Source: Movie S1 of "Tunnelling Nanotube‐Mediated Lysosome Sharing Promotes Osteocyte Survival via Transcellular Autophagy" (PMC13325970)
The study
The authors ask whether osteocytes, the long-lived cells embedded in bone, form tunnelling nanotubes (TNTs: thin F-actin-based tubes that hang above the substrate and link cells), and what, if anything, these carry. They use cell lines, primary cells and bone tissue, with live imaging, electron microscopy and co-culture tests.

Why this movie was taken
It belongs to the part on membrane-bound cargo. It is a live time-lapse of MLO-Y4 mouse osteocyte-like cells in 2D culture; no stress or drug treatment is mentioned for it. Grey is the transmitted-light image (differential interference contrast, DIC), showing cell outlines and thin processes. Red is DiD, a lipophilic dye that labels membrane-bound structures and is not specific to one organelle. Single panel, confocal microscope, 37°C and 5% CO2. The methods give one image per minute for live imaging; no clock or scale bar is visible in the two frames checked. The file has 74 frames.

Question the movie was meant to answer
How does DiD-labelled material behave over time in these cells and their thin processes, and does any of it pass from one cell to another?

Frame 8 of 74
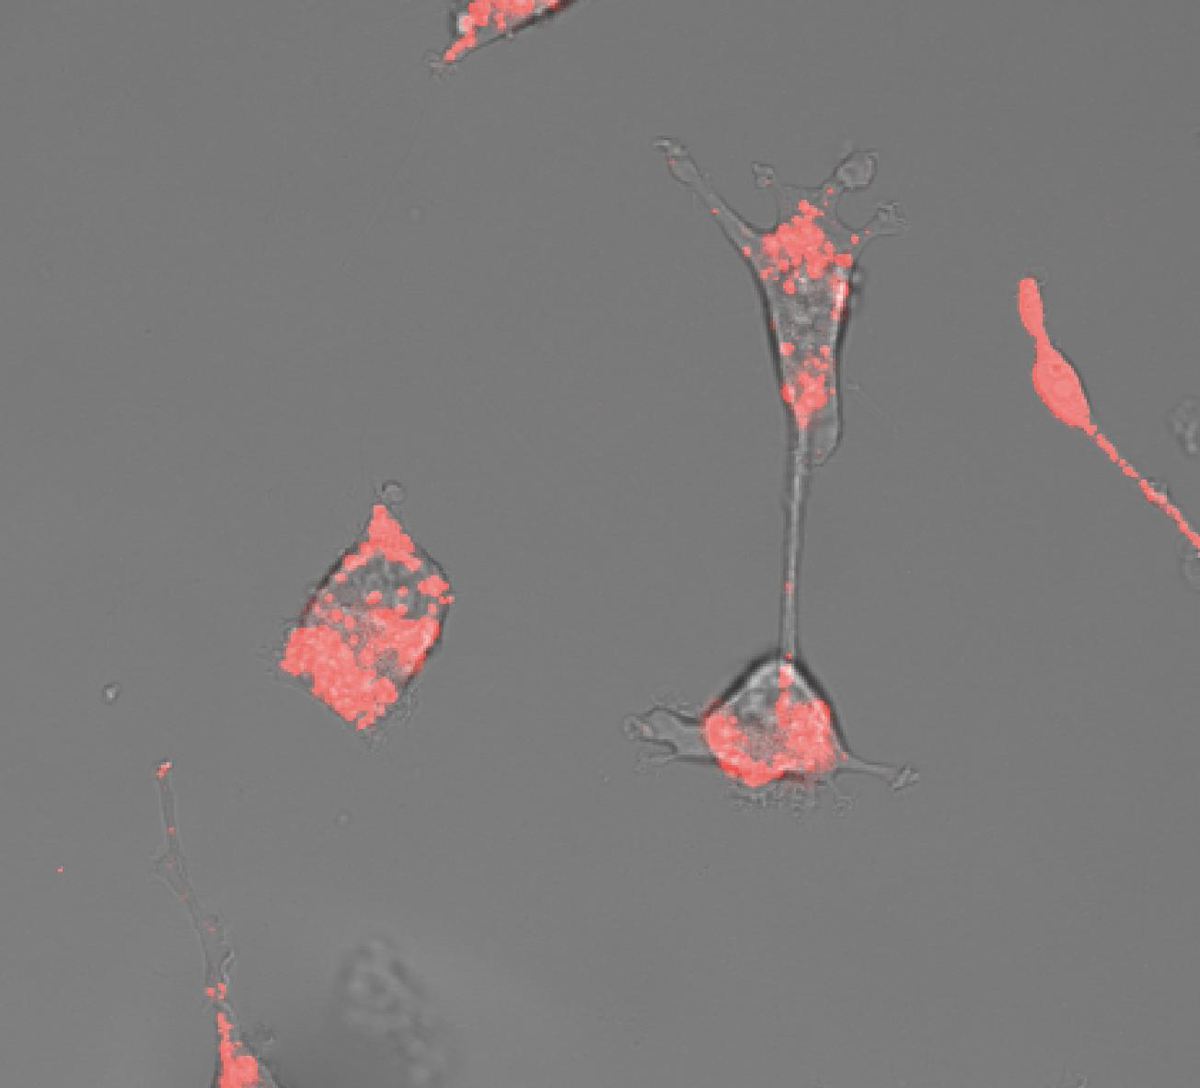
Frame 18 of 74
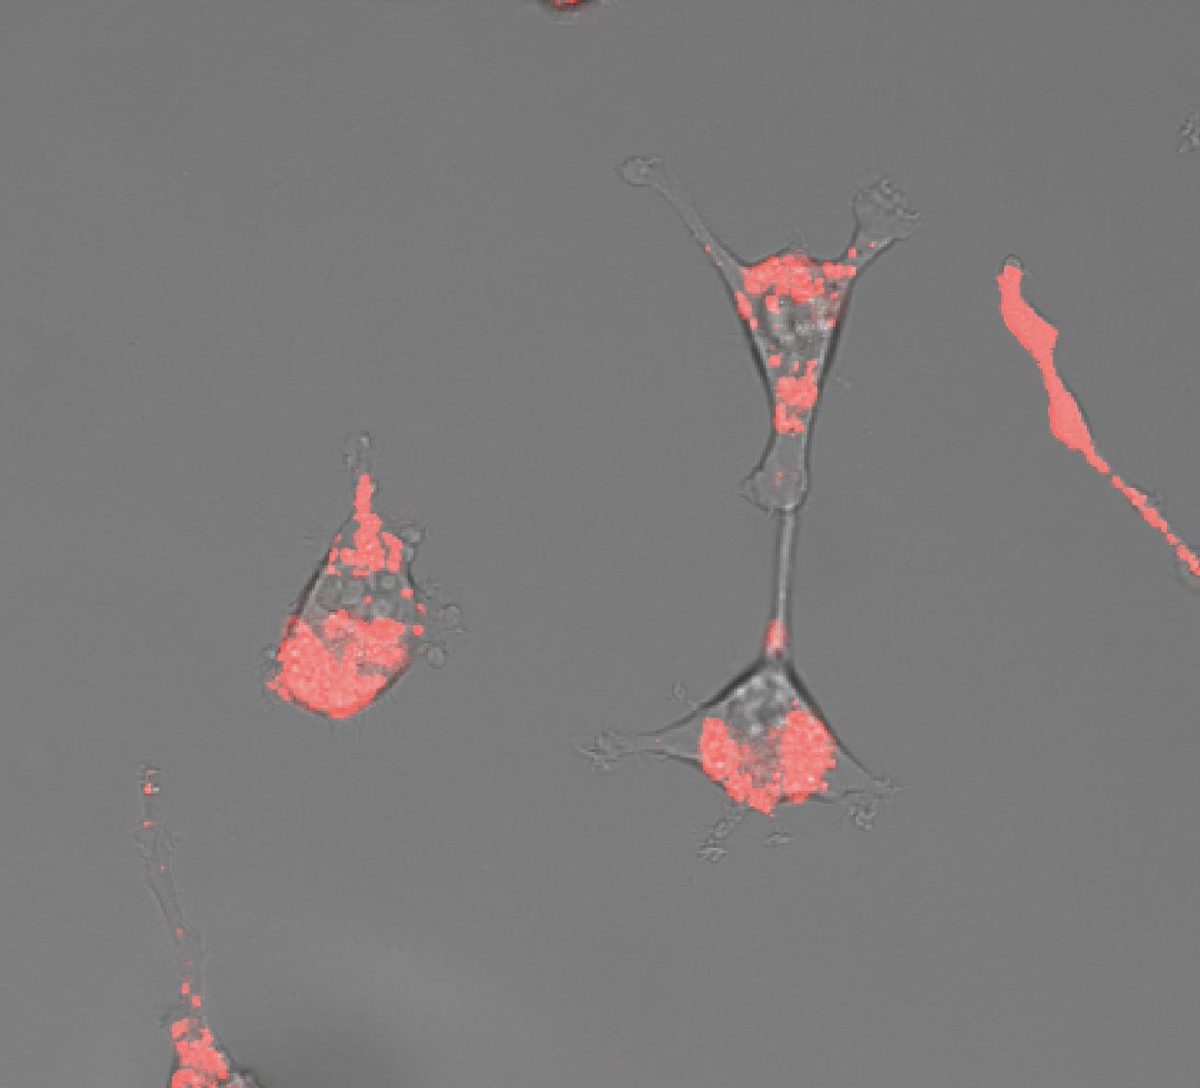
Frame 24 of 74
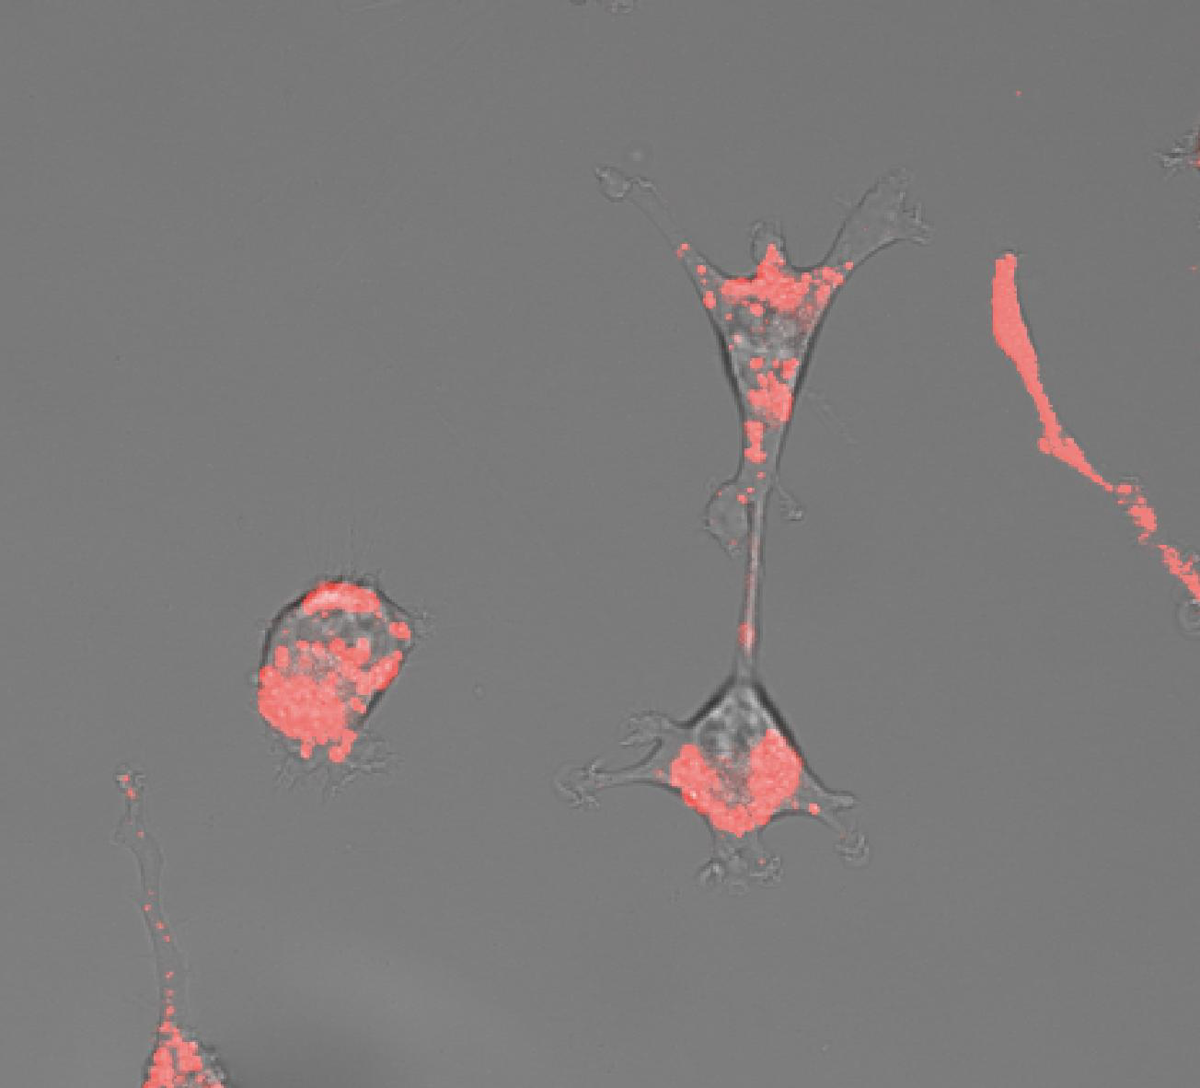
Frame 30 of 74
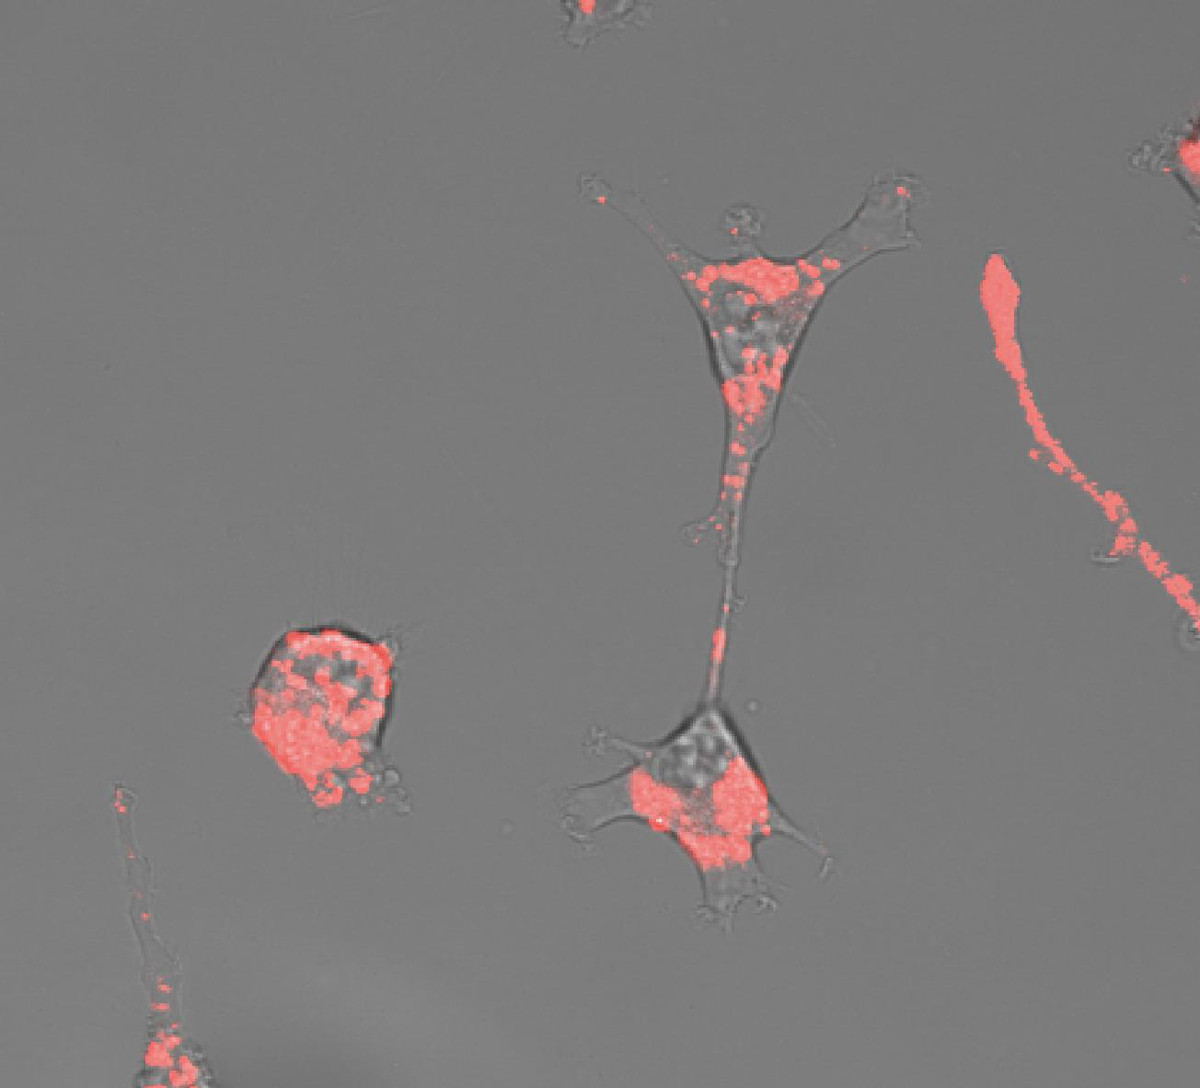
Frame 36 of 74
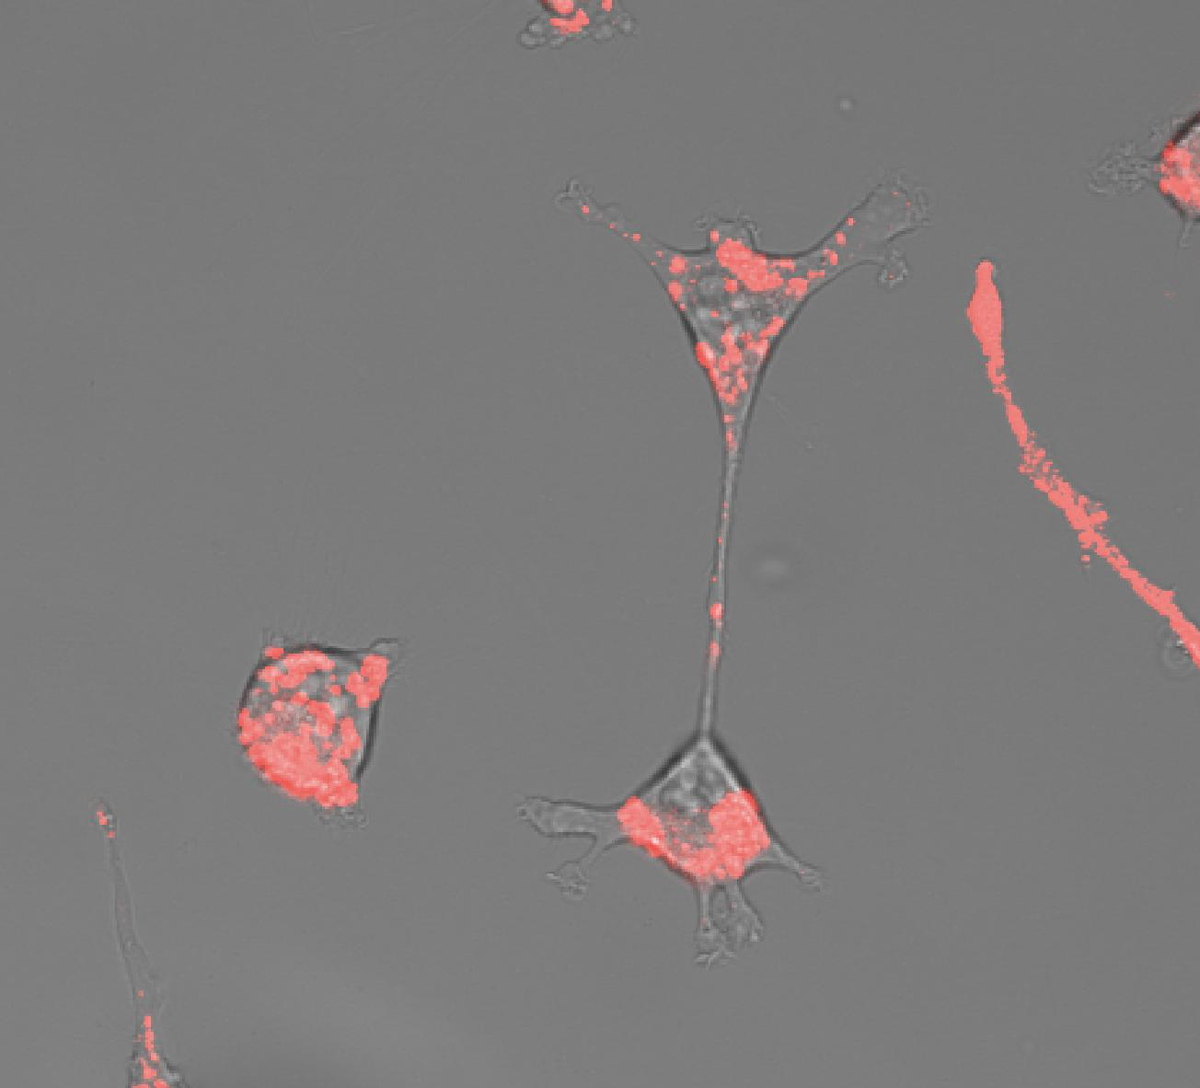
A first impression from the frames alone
Multi-step route by which compact-cell cargo may end up in the elongated cell. Seen: a DiD strand leaves the compact cell's main cluster (about frames 4-11), parks as a plug at the bridge mouth, lengthens and splits into spots (21-36), shuttles, then a main spot runs to the elongated cell's neck (about 57-70). Inference: this is staged transfer over about an hour, with parking, remixing and late capture, instead of one continuous run. Label smears around frames 22-23, spots merge around 40-41, and the elongated cell also loads the bridge, so the origin of the final punctum is not proven.

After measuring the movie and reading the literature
Cell cargo stalls midway before reaching a neighbour
In the one linked pair of bone-type cells filmed, dye-labelled material from one cell stalls in the bridge while that cell moves away, then splits and shuttles; label from the bridge ends on the other cell's side, but which cell it first came from is not proven.

What cannot be settled comes first. Both cells carry the same dye, in one plane, once a minute, so neither the source of the final spot nor an open bridge can be proved. My linking test failed its control. There is one bridge in one movie.

Within that limit the first reader's sequence is there. In frames 4-10 a DiD strand reaches from the compact cell's cluster to its apex, and by 11-12 a detached plug sits at the bridge mouth. Small bridge spots run into the apex just before, so the plug may be mixed from the start.

The plug then hardly moves: y 629-657 from frame 12 to 34, with the main spot at 646 in frame 56. The compact cell's label drops from y 760 to 938. The gap opens mainly because the cell leaves, about 90% in image coordinates or perhaps 70% if late stage drift held throughout. The early part therefore looks less like outward transport and more like cargo left behind.

Around 22-23 the label near the plug dims about fourfold, then recovers. From 33-36 it splits; the pieces part, meet at 39-41 and shuttle, while spots enter from the elongated cell. Both gaps count against a single lineage. From about 57 the main spot runs towards the elongated cell, closing from 154 to 32 px on a neighbouring spot by frame 67, and joins the neck cluster by about 70.

The first reader missed a collapse between frames 59 and 60. Five of five distal spots vanish (mass 87) and one clump appears at the retracted tip (82); label in the gap falls from 70 px to 0. The main spot had already started and barely shifts. A faint thread remains, so complete severing is not shown. What drives the run is untested.

The paper cites this movie for complete transport of one punctum. The movie supports arrival of label on the elongated side but not one unbroken punctum. The paper's Fig 5E kymograph of another TNT already shows plateau and reversal, and it describes dislodgement and apparent rupture in general. Fig S3's image could not be opened.

The nearest paper opened, PMC11035862, reports stepwise, backtracking, two-way and splitting mitochondria in TNTs. What is left is one combined sequence, so I score a new case of a known kind. Two dyes, one per cell, with fast 3D imaging would test it.

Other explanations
1. The final punctum came from the elongated cell. For: that cell loads the bridge from about frame 22; merge at 39-41; smear at 22-23; heavy spots at its neck. Against: positions follow the plug apart from those gaps. About 0.4 for that punctum.
2. The bridge is a process of the elongated cell lying on, or closed against, the compact cell. For: the label-bearing bridge collapses entirely towards the elongated cell; bright DIC streak over the apex at 5-10. Against: strand appears continuous with the compact cluster. One plane cannot decide. About 0.25.
3. A trailing process of the compact cell is pulled off by the elongated cell. For: compact cell moves away; the elongated cell's ruffle overlaps the bridge end at 8-24. Against: cargo keeps moving along the bridge. About 0.2.
4. A late division bridge between daughters. Start of the link is outside the movie; no midbody marker. About 0.15.
5. Pure recoil explains capture. Rejected for the main spot (started about frame 57, moved 11 px at the collapse); fits five of five distal spots, though individual identities cannot be followed through one 1-min step.
6. Imaging artefact. Repeated frames and clipped overlay cannot make the sequence; a focus change could cause the 22-23 dimming.
Rivals 1-4 overlap and are not exclusive.

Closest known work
Nearest: PMC11035862 (opened at passages), H28 mesothelial TNTs. Same: linear and stepwise migration, bidirectional movement, transient backtracking, fission; mitochondrial median 1.435 um/min. Differs: mainly mitochondria; no stall during cell withdrawal ending in bridge collapse in the passages read.
PMC11762852 (opened at passages): bidirectional LysoTracker-vesicle traffic in one bridge; DiD/DiO exchange; bridges connecting and breaking. Differs: no single staged route in the passages read.
PMC4476149 (opened at passages): lipid droplets move both ways in endothelial TNTs. Differs: cargo.
PMC13247071 (opened at passages): TNT snapping, no cargo followed.
PMC13237313 (opened at passages): review; dislodgement and TNT destruction as steps.
PMC6174351 (listing only): one-sided cut of a division bridge.
PMC11335167 (listing only): mitochondrial transfer between osteocytes.
Left as new: only the combination in one bridge of stall during source-cell withdrawal, mixing, and late arrival around bridge collapse.

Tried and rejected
Shortest-path linking for origin: failed its control. Background phase correlation for drift: jumps up to 150 px, discarded; one late speck only. DIC bridge width: noisy, unused. Corridor label sum: erratic at frames 10-25 because the strip cut the plug, replaced by a plug-centred sum. Label change at the compact apex on collapse cannot be read in bulk counts because the cell's own cluster shifts. Recoil as sole cause: rejected for the main spot. Splice: only two duplicate frames. Fig S3 image: unavailable.

